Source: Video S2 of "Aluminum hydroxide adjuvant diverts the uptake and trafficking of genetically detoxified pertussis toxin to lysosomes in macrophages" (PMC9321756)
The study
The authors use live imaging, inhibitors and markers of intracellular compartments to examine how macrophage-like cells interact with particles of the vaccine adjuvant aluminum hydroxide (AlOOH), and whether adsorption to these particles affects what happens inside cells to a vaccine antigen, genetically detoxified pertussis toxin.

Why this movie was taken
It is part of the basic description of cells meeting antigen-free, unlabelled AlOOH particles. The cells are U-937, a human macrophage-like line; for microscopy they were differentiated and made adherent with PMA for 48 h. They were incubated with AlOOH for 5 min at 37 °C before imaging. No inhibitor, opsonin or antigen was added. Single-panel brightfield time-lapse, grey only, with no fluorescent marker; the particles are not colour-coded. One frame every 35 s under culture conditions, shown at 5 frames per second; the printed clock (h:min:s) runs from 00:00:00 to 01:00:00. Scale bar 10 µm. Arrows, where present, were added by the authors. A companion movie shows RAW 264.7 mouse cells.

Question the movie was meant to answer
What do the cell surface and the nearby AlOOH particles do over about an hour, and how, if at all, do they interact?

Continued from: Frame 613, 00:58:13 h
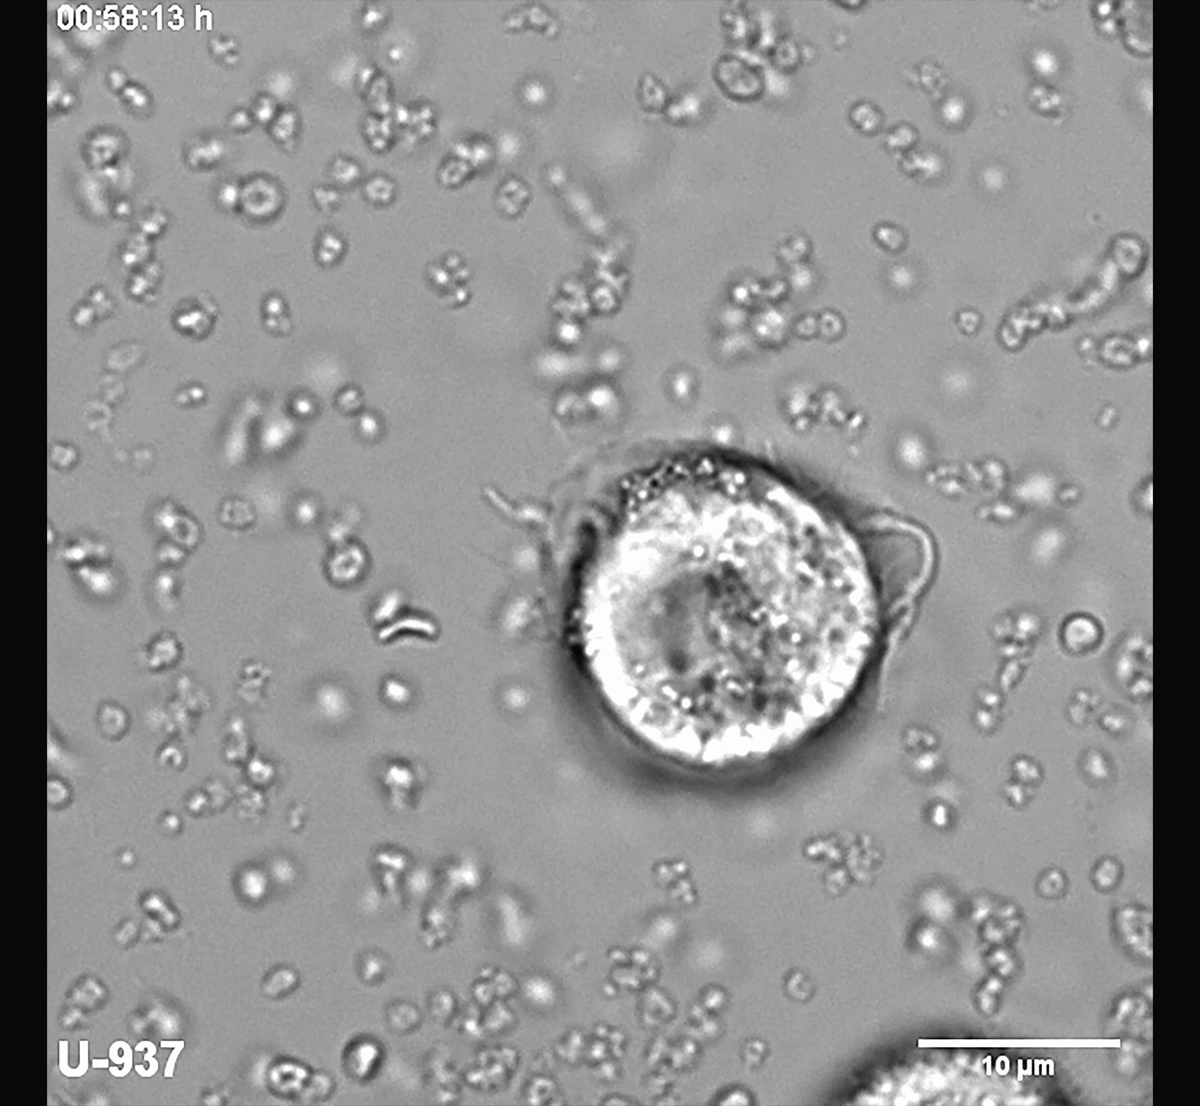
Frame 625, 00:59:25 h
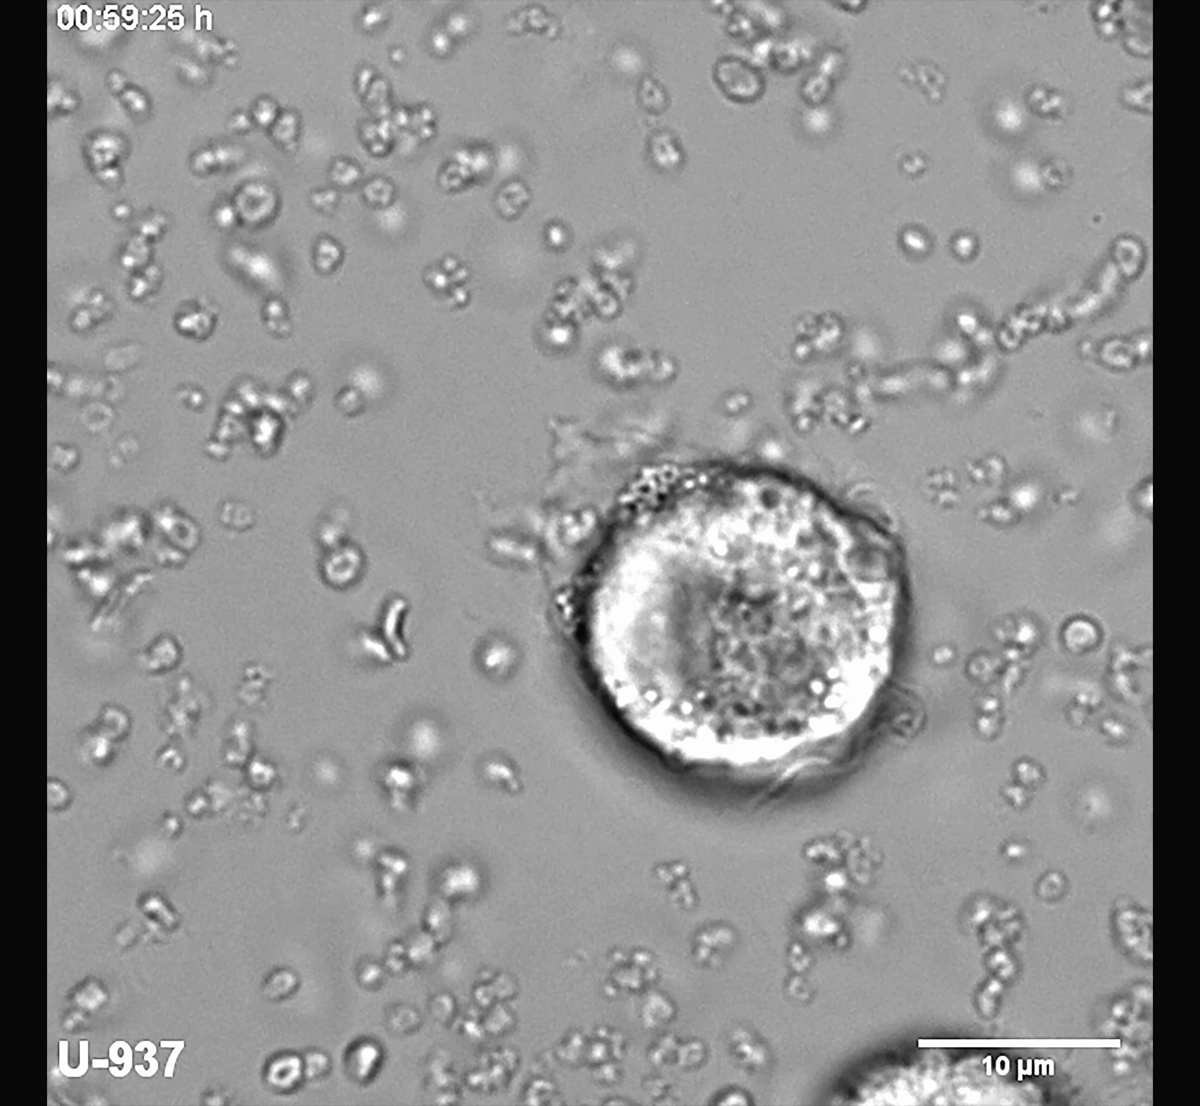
The macrophage draws its newest loop into the flank away from the nucleus and may have sealed it as a small macropinosome. By 58:49 the loop lies flat along a margin that has become angular. At 59:25 the body bulges about 1 µm farther that way, and a clear compartment about 2 µm across sits just inside. The site and timing favour closure, but a folded edge or an older vesicle is possible, and I see no particle in it. The bulge suggests that cortical tension has eased there or that the fold's membrane merged into the body outline.

Ruffling moves on within 35 s: a tight curl about 2 µm wide and thin overlapping folds now stand at the lower margin.

The upper veil spreads again by 58:49, meeting a cluster that is no longer distinct at 59:25, with no visible pull. Most upper granules again form a raised clump outside the bright edge, so their overlap at 58:13 was probably not entry. A blurred rod and a rounded particle lie near that veil, still outside.

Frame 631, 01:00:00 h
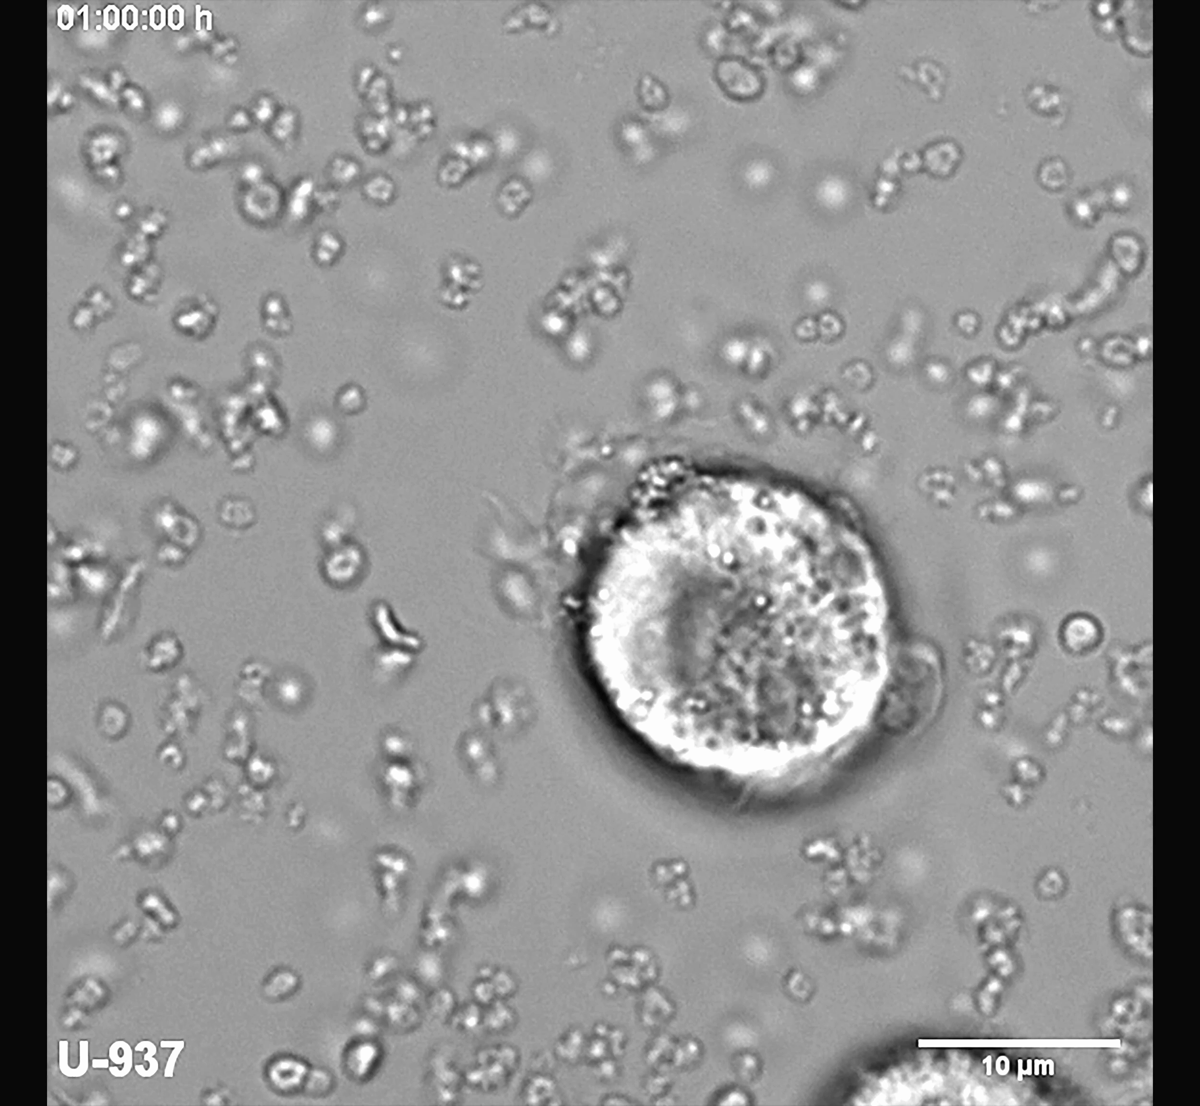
The macrophage ends the hour still ruffling, turning the tight curl at its lower margin into a broad, rounded loop within 35 s. The loop stands about 3 µm out and spans about 5 µm, with a smaller rounded pocket at its base. It is probably another actin-driven macropinocytic cup, but it has not visibly sealed and holds no recognisable particle. The neighbouring thin folds shrink.

The flank away from the nucleus draws back about 1 µm, so its bulge was brief. A clear compartment about 2 µm across stays just inside and moves with the margin, modestly favouring a sealed vesicle.

Upper granules pack into a tighter clump outside the cell edge, and fine veil strands now border a blurred particle, without demonstrated capture. The bent rod is still free. Over the hour, repeated probing and ruffling thus gave surface attachment and one probable rod capture, while many contacts failed; AlOOH inside the cell was never resolved without a label.

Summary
The PMA-differentiated U-937 cell acts as a surface-probing macrophage. It continually raises ruffles, veils and thin protrusions, probably through Rac-Arp2/3 actin assembly, then folds them back within tens of seconds as cortical actomyosin contracts. A 6 µm protrusion touched a particle at 05:56 and let it go by 07:43; the same particle, still in place at 12:28, then probably moved about 3 µm inward with the veils by 14:15, and was lost from view after 15:26.

From about 19:00, looped folds gave way to clear compartments, consistent with macropinocytosis; the clearest sequence ran from 43:58 to 46:20, followed by shrinkage of the compartment to about 2 µm by 48:43. One vacuole became a giant by 33:16 as its neighbour shrank, and was no longer visible at 38:01.

The cell gripped a rod at 33:16, pulled it to its margin by 33:52 and probably enclosed it between 36:50 and 39:12. Later contacts with clusters did not visibly end in capture. Granules, possibly AlOOH, gathered on the upper rim, and a new loop stood open at 01:00:00.

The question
The movie answers the question partly. It clearly shows continuous membrane remodelling, particles settling around the cell, and ruffles or thin protrusions touching some of them. The strongest active interaction is at 33:16–33:52, when strands, probably the edges of a fold seen at 32:40, join the rod and it moves 3 µm to the cell while its neighbours stay put. Enclosure is probable at 36:50–39:12, but no phagosome containing the rod is identifiable. The free bent rod near the veil from 53:28 probably drifted in, though release is not excluded. Most contacts fail (07:43, 27:55, 53:28). Without a label, AlOOH identity and entry are unproven here; in a companion movie, a labelled particle does pass inside the actin rim of a U-937 cell within about eight minutes. Without a particle-free control, the movie cannot show that AlOOH triggers ruffling, since PMA might.

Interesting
First, the upper granules gather on the side opposite the cell's net shift of about 6 µm between 00:00 and 01:00. Rearward membrane and cortical flow might sweep attached particles into a cap. The pattern is fairly clear; the cause is a guess, and the granules may be the cell's own, since similar dots fill the cytoplasm and a neighbouring cell has a granular fringe at 00:00, when few particles had settled. Labelled AlOOH with a membrane-impermeant quencher, plus blebbistatin or Arp2/3 inhibition, would test it.

Second, the giant vacuole swells to about 7 µm and disappears between 33:16 and 38:01. Transfer from neighbouring macropinosomes followed by ion efflux, tubulation or exocytosis could explain this, though focus limits confidence to moderate. Fluid-phase dextran in z-stacks, with PIKfyve or ion-channel inhibitors, would separate these.

Third, both particles drawn inward had been touched earlier and left in place: the first at 05:56, the rod at 27:19. The outcome may therefore depend less on the particle than on the contact: its area, how long it lasts, or whether a broad fold rather than a thin strand makes it. Confidence is low with two events. Scoring repeated contacts with labelled particles of defined shape, with actin or membrane marked, would test this.

